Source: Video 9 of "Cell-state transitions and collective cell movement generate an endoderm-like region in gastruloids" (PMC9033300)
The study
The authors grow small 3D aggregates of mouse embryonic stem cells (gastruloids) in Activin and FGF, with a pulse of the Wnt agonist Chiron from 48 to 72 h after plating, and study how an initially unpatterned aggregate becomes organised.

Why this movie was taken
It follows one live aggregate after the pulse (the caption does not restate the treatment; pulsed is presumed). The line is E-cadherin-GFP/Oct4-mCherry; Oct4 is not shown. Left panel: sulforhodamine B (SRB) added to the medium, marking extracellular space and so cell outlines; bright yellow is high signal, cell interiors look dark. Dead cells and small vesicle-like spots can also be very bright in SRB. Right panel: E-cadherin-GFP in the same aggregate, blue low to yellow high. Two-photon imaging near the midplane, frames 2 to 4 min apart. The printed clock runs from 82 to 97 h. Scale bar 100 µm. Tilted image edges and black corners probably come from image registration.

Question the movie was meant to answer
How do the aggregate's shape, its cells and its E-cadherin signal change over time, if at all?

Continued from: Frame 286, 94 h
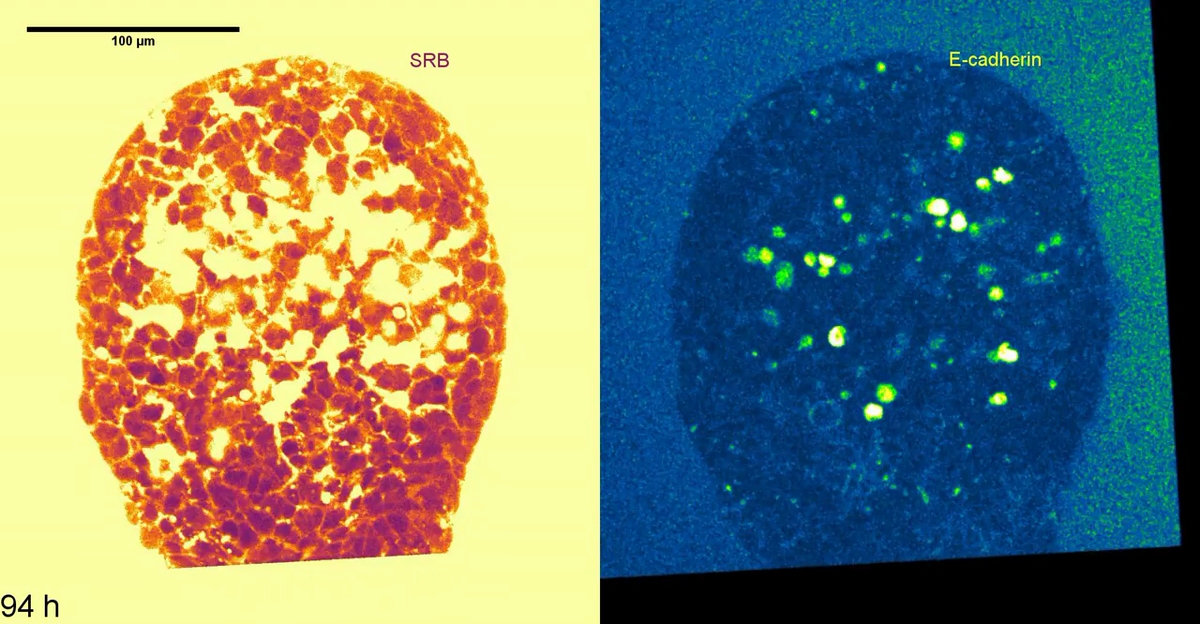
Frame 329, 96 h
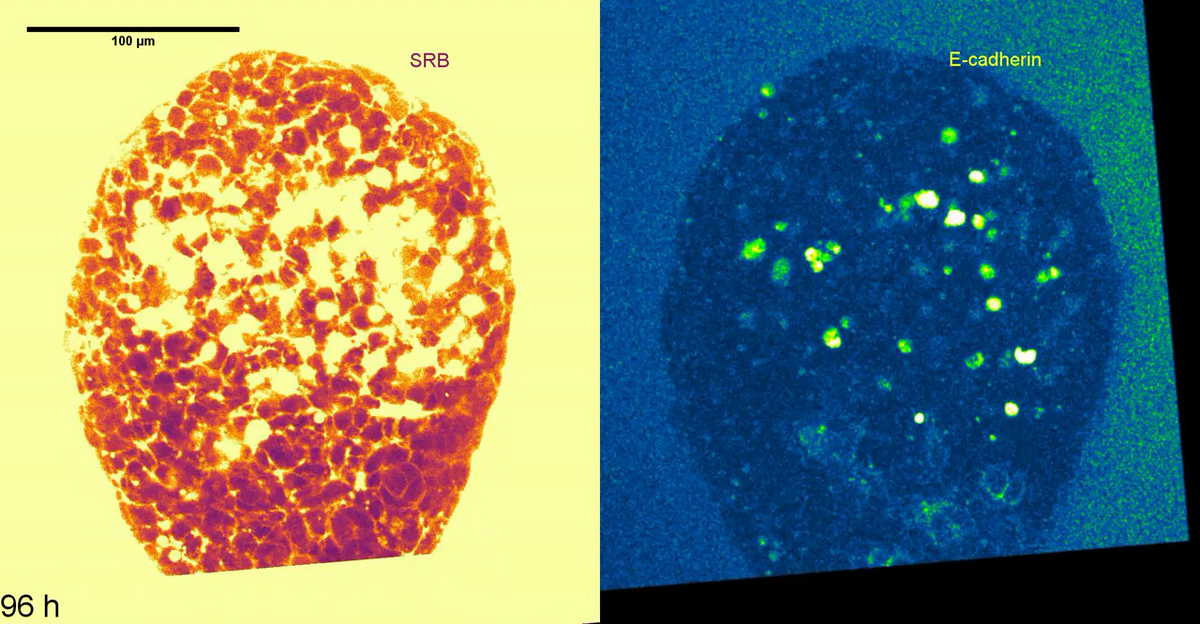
Some cells near the compact pole again carry E-cadherin around their contacts, as small local islands rather than a restored network. Faint rings and meshes appear there by 95 h, and several persist to 96 h. One near a flank surrounds a rounded cell or tight group, roughly 20 µm across, with a smooth SRB outline. Unlike the earlier ring around a dye-filled body, its interior largely excludes SRB, which supports real contacts. In mouse embryos, endoderm progenitors keep E-cadherin while mesoderm cells lose it [PMC8277579], so these could be endoderm-like cells, but no identity marker is shown here. Renewed junction assembly could explain the islands, as could surviving E-cadherin-positive cells moving into the section; their reappearance makes bleaching alone a poor explanation for the earlier dimming.

The loosening I described at 94 h stops advancing. The wedge of space breaks into pockets and cells along one flank close up, but the SRB-filled share of the core near the border stays at about 13%, so spaces are redistributed rather than lost. The midline stream has slowed to about 3 µm/h, little different from the flanks, so the tissue-wide circulation is essentially over.

The body is about 4% wider, and the neck toward the still-hidden compact pole smooths into a taper.

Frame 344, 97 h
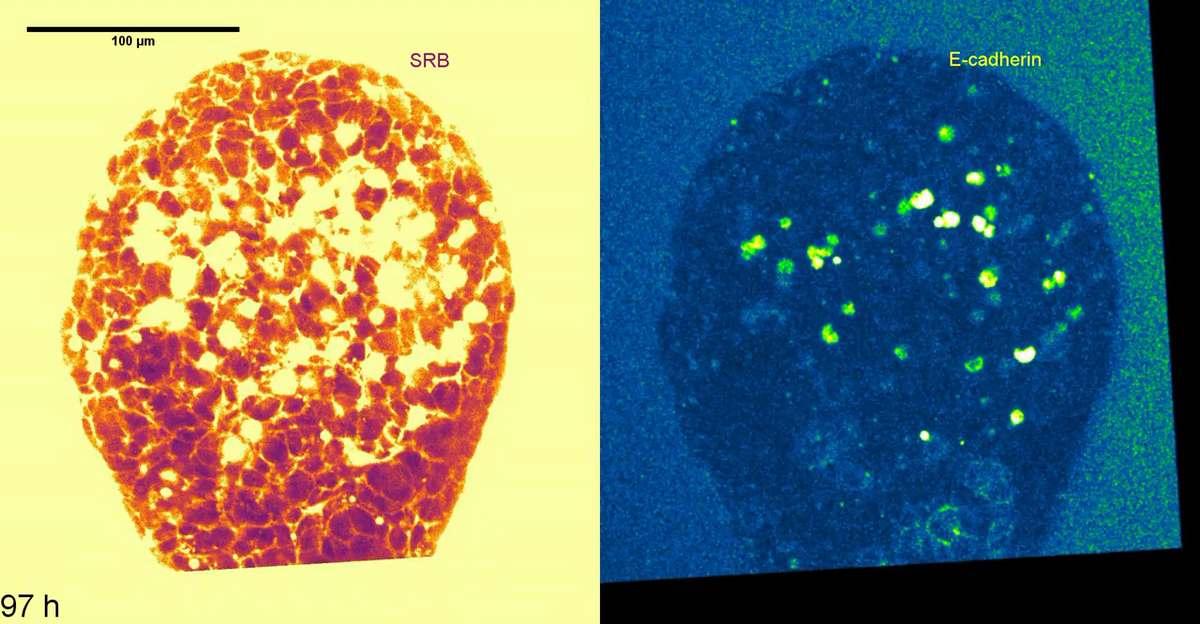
Near the compact pole, cells carrying E-cadherin are now organised as rounded, multicellular islands, which strengthens the case for real contacts. Two neighbouring groups keep their E-cadherin meshes through most of the interval. By 97 h the one nearest the pole has its clearest ring, within a fainter halo, and SRB shows tightly apposed cells behind a smooth, curved boundary. From mid-interval, an SRB-filled cleft opens beside the flank island, widens, then narrows into a crescent. Stronger adhesion inside the islands than toward their neighbours could round and separate them, as in sorting, but tension and cell identity are unmeasured. The flank island's signal becomes fainter and more diffuse, and a third mesh deeper in the core nearly fades, so recovery stays local; slight focal shifts may contribute.

The large spaces and their trapped bright bodies persist, while gaps between cap cells widen slightly. Width is unchanged and core and flanks no longer move in opposite directions, so the body is settling rather than extending in this view. The compact pole remains hidden, leaving final elongation unresolved.

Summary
This gastruloid begins as two tissues in one body: a compact, E-cadherin-bearing mass and a loose region with little junctional E-cadherin. At 82 h the mass is already asymmetrically placed, so the initial symmetry breaking came before the movie. Wnt and Activin/Nodal signalling are known to promote such loosening in related systems, but neither is measured here.

Core cells carry a broad E-cadherin network at 82–83 h, yet by 85 h only a faint mesh remains although they stay packed. From about 84 h the tissue circulates: midline core cells stream toward the compact pole while flank cells move toward the loose pole. The stream peaks near 14 µm/h at 88–89 h and the opposed motion is nearly gone by 95 h. Flank cells probably build the cap that encloses the loose tissue, about 23 µm thick at 85 h and 55 µm at 89 h. By 89 h the tapered compact end has left the field. Loosening reaches the core around 94 h and then holds. From 95 h, E-cadherin returns locally near the compact pole, in groups that form rounded islands by 97 h. Differential adhesion could contribute to their rounding, but was not tested.

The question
The movie answers partly. The outline lengthens from about 203 to 245 µm between 82 and 88 h while width rises only from 191 to 203 µm, so the aggregate elongates as well as grows; width then reaches 212 µm by 97 h. The hidden compact pole prevents measuring final elongation. Packing changes regionally: spaces dominate the loose side at 82 h, lie beneath a cellular cap by 89–92 h, and extend among core cells by 94–97 h. E-cadherin goes from a broad network (82 h) to a faint mesh (85 h), then to small islands (97 h). Opposed motion of core and flanks is not explained by a simple roll, but bleaching and focal shifts still limit inference from one plane of one aggregate. Without lineage markers or cell tracking, identity changes and the origin of the islands remain unknown.

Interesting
1. The core and flanks flow in opposite directions for about ten hours, and the cap thickens during the strongest flank movement. I am confident of the flow, less of its cause: cell crawling, surface tension differences or active intercalation could drive it. Mosaic labelling would show whether flank cells become cap cells; inhibiting Rho kinase would test contractility.

2. Core tissue stays packed for hours after most visible junctional E-cadherin fades. N-cadherin or residual E-cadherin might hold it. The delay is moderately certain, but the stream carries cells toward and out of the far edge of view, so the cells that loosen at 94 h are not simply those seen in the same place at 85 h. Tracking cells while imaging both cadherins could test this.

3. E-cadherin-positive cells occupy smooth, rounded islands at 97 h, one beside a cleft. A sister aggregate imaged at four depths shows the same retreat of E-cadherin toward one pole and ends with rounded islands, so this is unlikely to be a focus effect alone. They could be endoderm-like cells, which keep E-cadherin in embryos [PMC8277579]. I am fairly confident of the islands, not of their identity. Mosaic tracking would separate re-expression from cell arrival; FOXA2 and SOX17 staining would test fate, and E-cadherin knockdown the role of adhesion.

